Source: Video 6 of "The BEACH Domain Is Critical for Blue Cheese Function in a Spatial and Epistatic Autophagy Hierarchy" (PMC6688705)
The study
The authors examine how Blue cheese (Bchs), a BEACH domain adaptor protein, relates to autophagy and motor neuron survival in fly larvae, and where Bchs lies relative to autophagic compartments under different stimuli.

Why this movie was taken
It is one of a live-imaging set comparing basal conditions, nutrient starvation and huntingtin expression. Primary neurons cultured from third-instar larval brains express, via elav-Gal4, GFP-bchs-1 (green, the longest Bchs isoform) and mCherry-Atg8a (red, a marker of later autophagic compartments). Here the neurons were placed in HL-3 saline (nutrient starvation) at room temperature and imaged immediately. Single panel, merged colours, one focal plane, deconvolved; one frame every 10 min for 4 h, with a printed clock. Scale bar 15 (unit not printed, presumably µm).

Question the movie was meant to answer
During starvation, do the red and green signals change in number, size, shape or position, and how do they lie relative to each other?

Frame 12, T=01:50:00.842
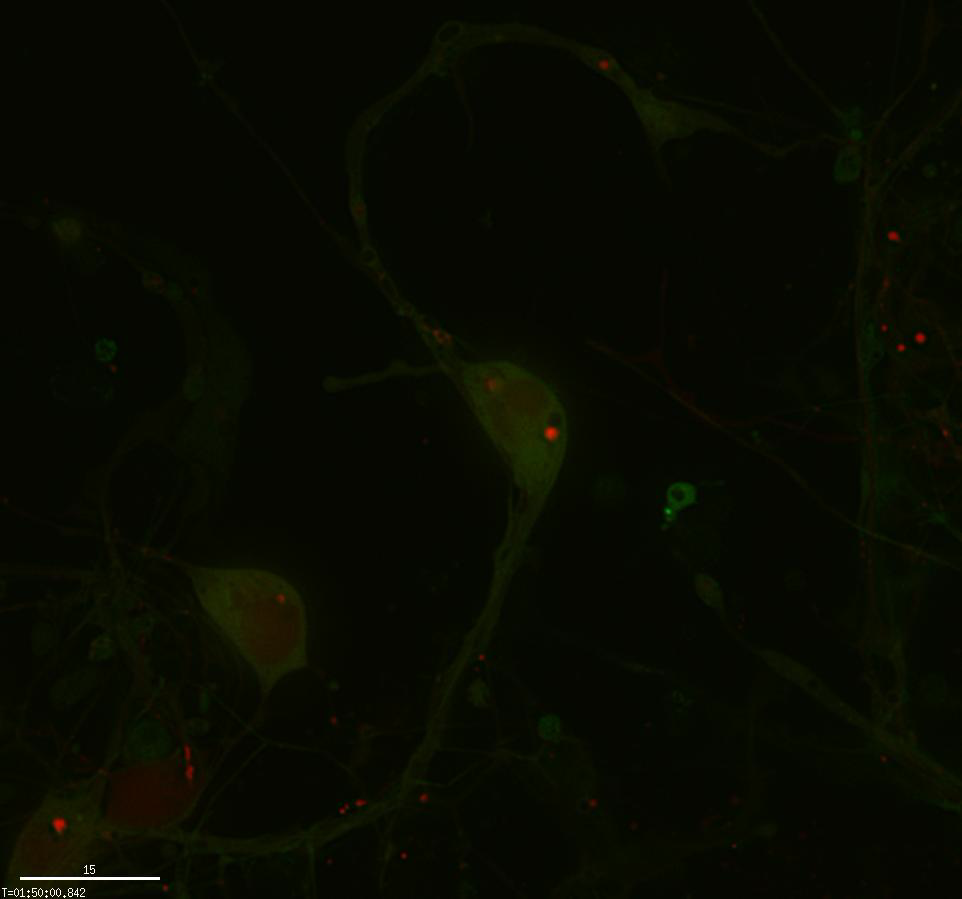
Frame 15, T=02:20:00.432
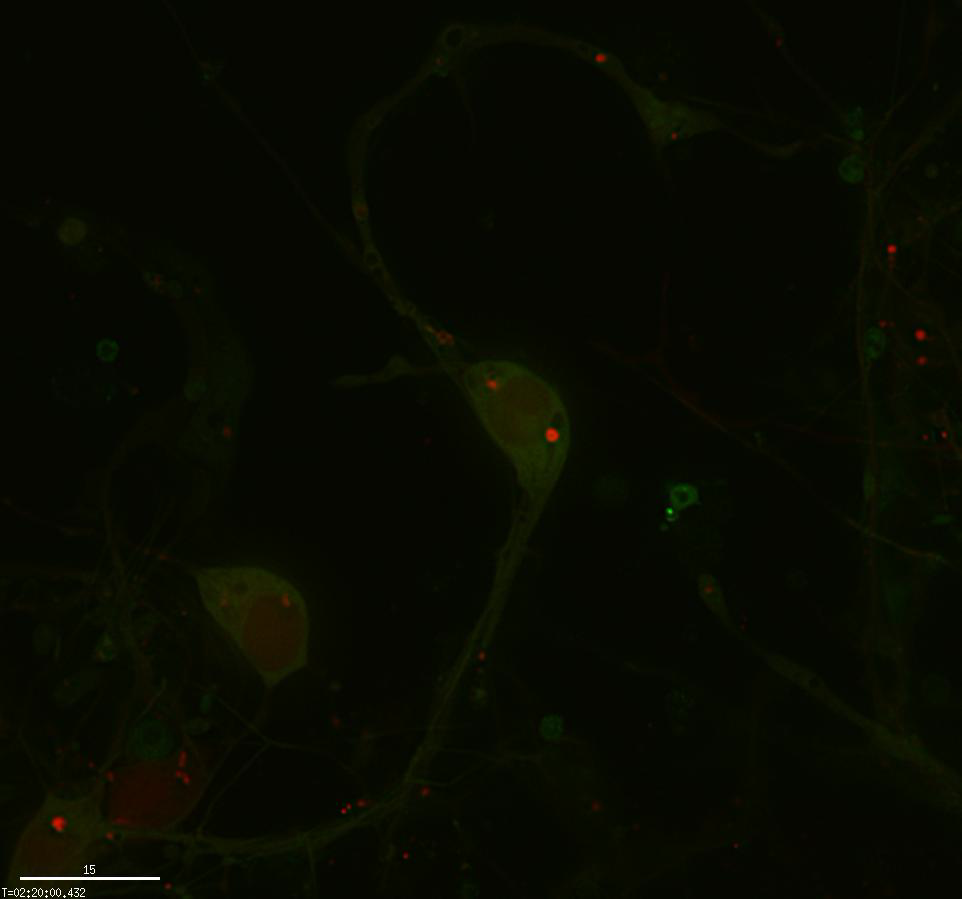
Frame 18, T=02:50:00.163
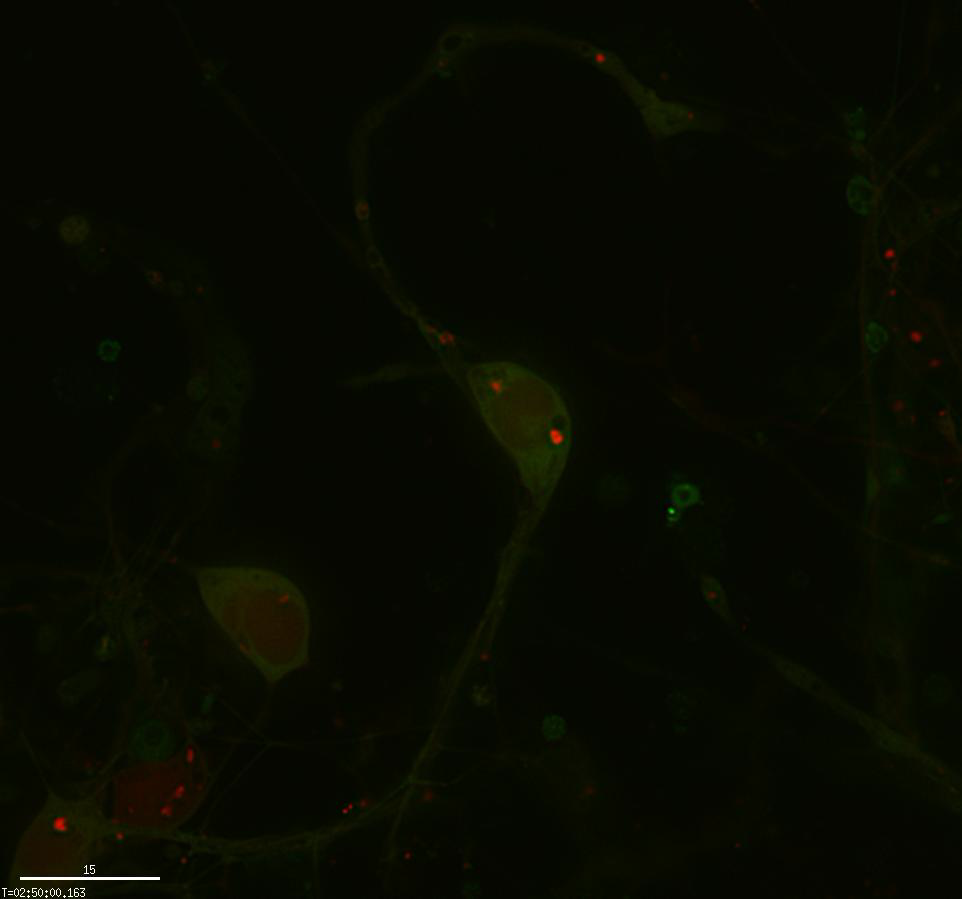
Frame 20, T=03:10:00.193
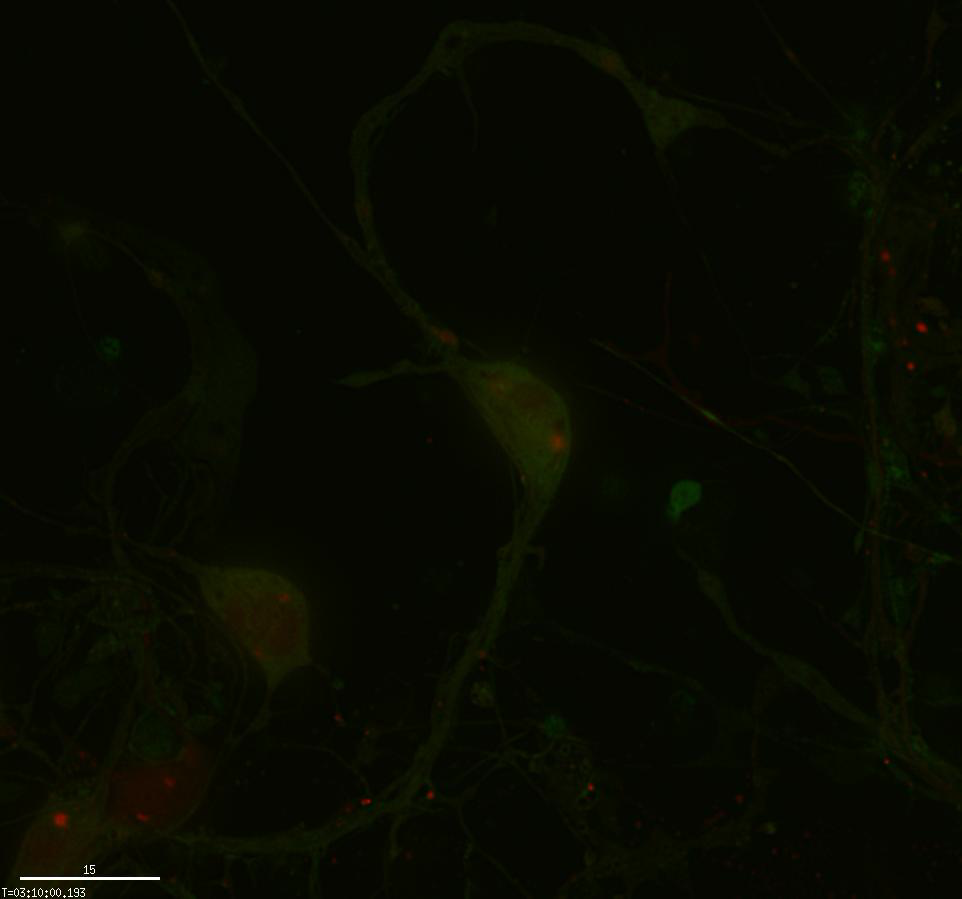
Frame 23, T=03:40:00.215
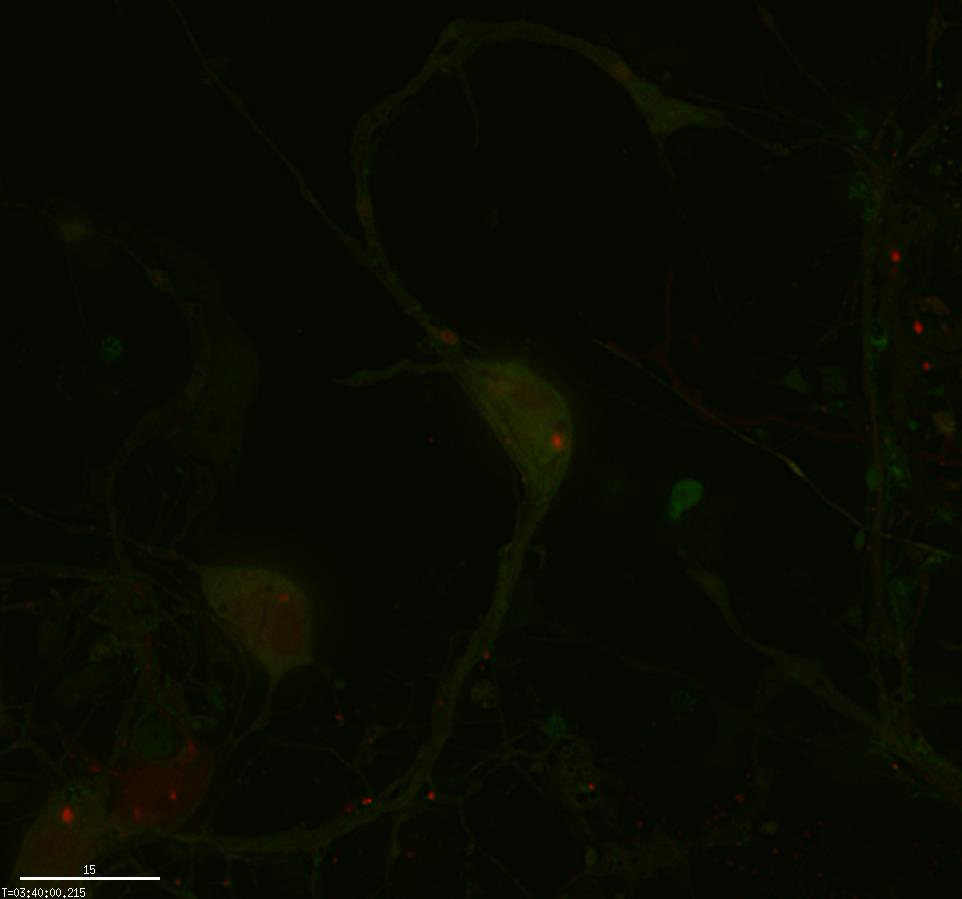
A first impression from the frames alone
A mottled, vacuole-filled body appears beside a neurite and stays for over two hours. Seen: a rounded body about 2-3 µm across, carrying weak Bchs and Atg8a signal and small dark cavities, is not evident beside this neurite in frames 1-10. It is faint in frame 11, clear in frame 12 and still there in frame 25. It shows in both the deeper mid-movie plane and the neurite plane of frames 19-25, and is not evident in the similar neurite plane of frames 1-4, so focus alone is a weak explanation. The notes do not describe it. Inference: the neurite may have extruded cytoplasm and vesicles (exopher-like), swollen a side branch, or been touched by drifting cell debris. Established: C. elegans neurons extrude large cargo-filled vesicles under proteostatic stress, and fasting can increase this. Whether fly neurons in culture do so under starvation is open. The adjacent Atg8a punctum was there earlier (from about frame 5), so its proximity could mark the release site or be coincidence.

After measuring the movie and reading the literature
The mottled body was there from the start
The speckled body beside the nerve process does not appear halfway through the film: a dim bulge is at the same spot in the first frames and is lost for a while when focus shifts, and whether its small dark holes are new cannot be settled from this film.

The first reader saw a mottled body appear beside a neurite at about frame 11 and offered extrusion, a swollen side branch or debris. The body is real; its appearance is not.

With contrast raised, a dim blob lies at the same place in frames 1-3, 3 of 3 clear early frames. Its centre is within about 6 px of the later body, mostly stage drift, and its width is 17-18 px against 17-24 px later. Its contrast, 9.6-11.8, exceeds the 99th percentile of dark spots, although in frame 2 not the maximum. It fades in frames 5-8 together with the neighbouring fine branches, when focus leaves that plane, and returns from frame 9. This meets the reader's own refutation test.

The body later looks brighter and full of holes. Fine texture rises from 1.1-1.4 to 3.0-6.5 grey levels, and from 0.10-0.14 to 0.15-0.28 per unit brightness. I tested whether optics could explain this. Blurring the late body by 2 px, dimming it and recompressing it gives 0.09-0.17, the same as the early frames. So a small focus offset is enough, and new mottling of this body is undecided, about even.

Other structures give mixed evidence. Late hole counts lie wholly above early ones in 2 of 10 boxes on thin processes, and one of the two contains the body itself; two boxes fell. One soma rose and one did not, so no claim about thin processes as a class is kept. The convincing case is one flat process, 4-6 to 8-12 holes. Hole density over all cell area about doubles in this movie, rises weakly in starved Movie 2, does not rise in fed Movie 5, but also rises somewhat in Movie 1. Single fields with different start times and focus cannot show a cause.

No budding or release is seen. The frame 13 bridge to the neurite suggests a side swelling, but continuity is untested. Extrusion during the movie is about 2% likely.

The source describes only Atg8a autophagosome enlargement for this movie; Supplementary Figure S9F shows the field but crops the body out. Figures 1 and 5-7 do not bear on it. The nearest paper opened reports gradual LC3-negative vacuolation in mammalian cells after changes of bathing solution (PMC11599563). The event as reported is a focus artefact; interest is low.

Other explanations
1) Pre-existing bulge that truly gained holes: about 45-50%. Evidence above. 
2) Pre-existing bulge mottled all along, slightly out of plane early: about 45%, raised after a check because blur of about 2 px plus dimming and compression matches the early texture. Against: a fine branch next to it is sharp in frames 1-3, and the flat process gains holes in the comparable late plane; both may lie at another depth. 
3) Exopher-like extrusion at frames 11-12: about 2%. The body predates it; no budding or release seen; the bridge in frame 13 shows apparent contact, not release. An extrusion before the movie began cannot be excluded. 
4) Debris already stuck there before the start: about 5%. Against: its red-green mix resembles the neurites, unlike the strongly green spheres nearby. 
5) Debris drifting in at frames 10-12: under 1%.

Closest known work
PMC11599563 (opened in passages): mammalian cells in hypotonic, low-chloride or low-sodium buffers gradually form LC3-negative vacuoles, visible from 30 min and prominent by 2 h; it lists starvation among many causes of vacuolation. Same: slow vacuole growth after a change of bathing solution, if the holes here are new. Differs: mammalian cells, phase contrast; HL-3 is not shown to be hypotonic to the culture medium. Left as new: at most the setting, fly neuronal processes, and it is unproven here. 
PMC12976878, PMC10023159, PMC11386954 (abstracts only): C. elegans exophers, including after 6 h food withdrawal. Micron-sized vesicles near neurons, but extruded; here no extrusion is seen. 
PMC6688705 (source, opened): same movie, other feature.

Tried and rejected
My first draft made vacuolation of the body the main reading (75%) and said thin processes but not somata were affected. The blur test and the count over 10 thin boxes and 2 somata do not support that, and both were narrowed. A Laplacian dark-spot count was swamped by gaps between branches (29-41 early, 34-43 late). Texture per contrast in an 11 px disc showed no change (0.27-0.32 early in frames 1-3, 0.26-0.36 late); edge and branch may dominate it, but it also goes against new mottling. Peak-tracked centres in frames 4-8 jump to other structures and were not used. Edge width in a check was unstable (frame 19) and was not used.

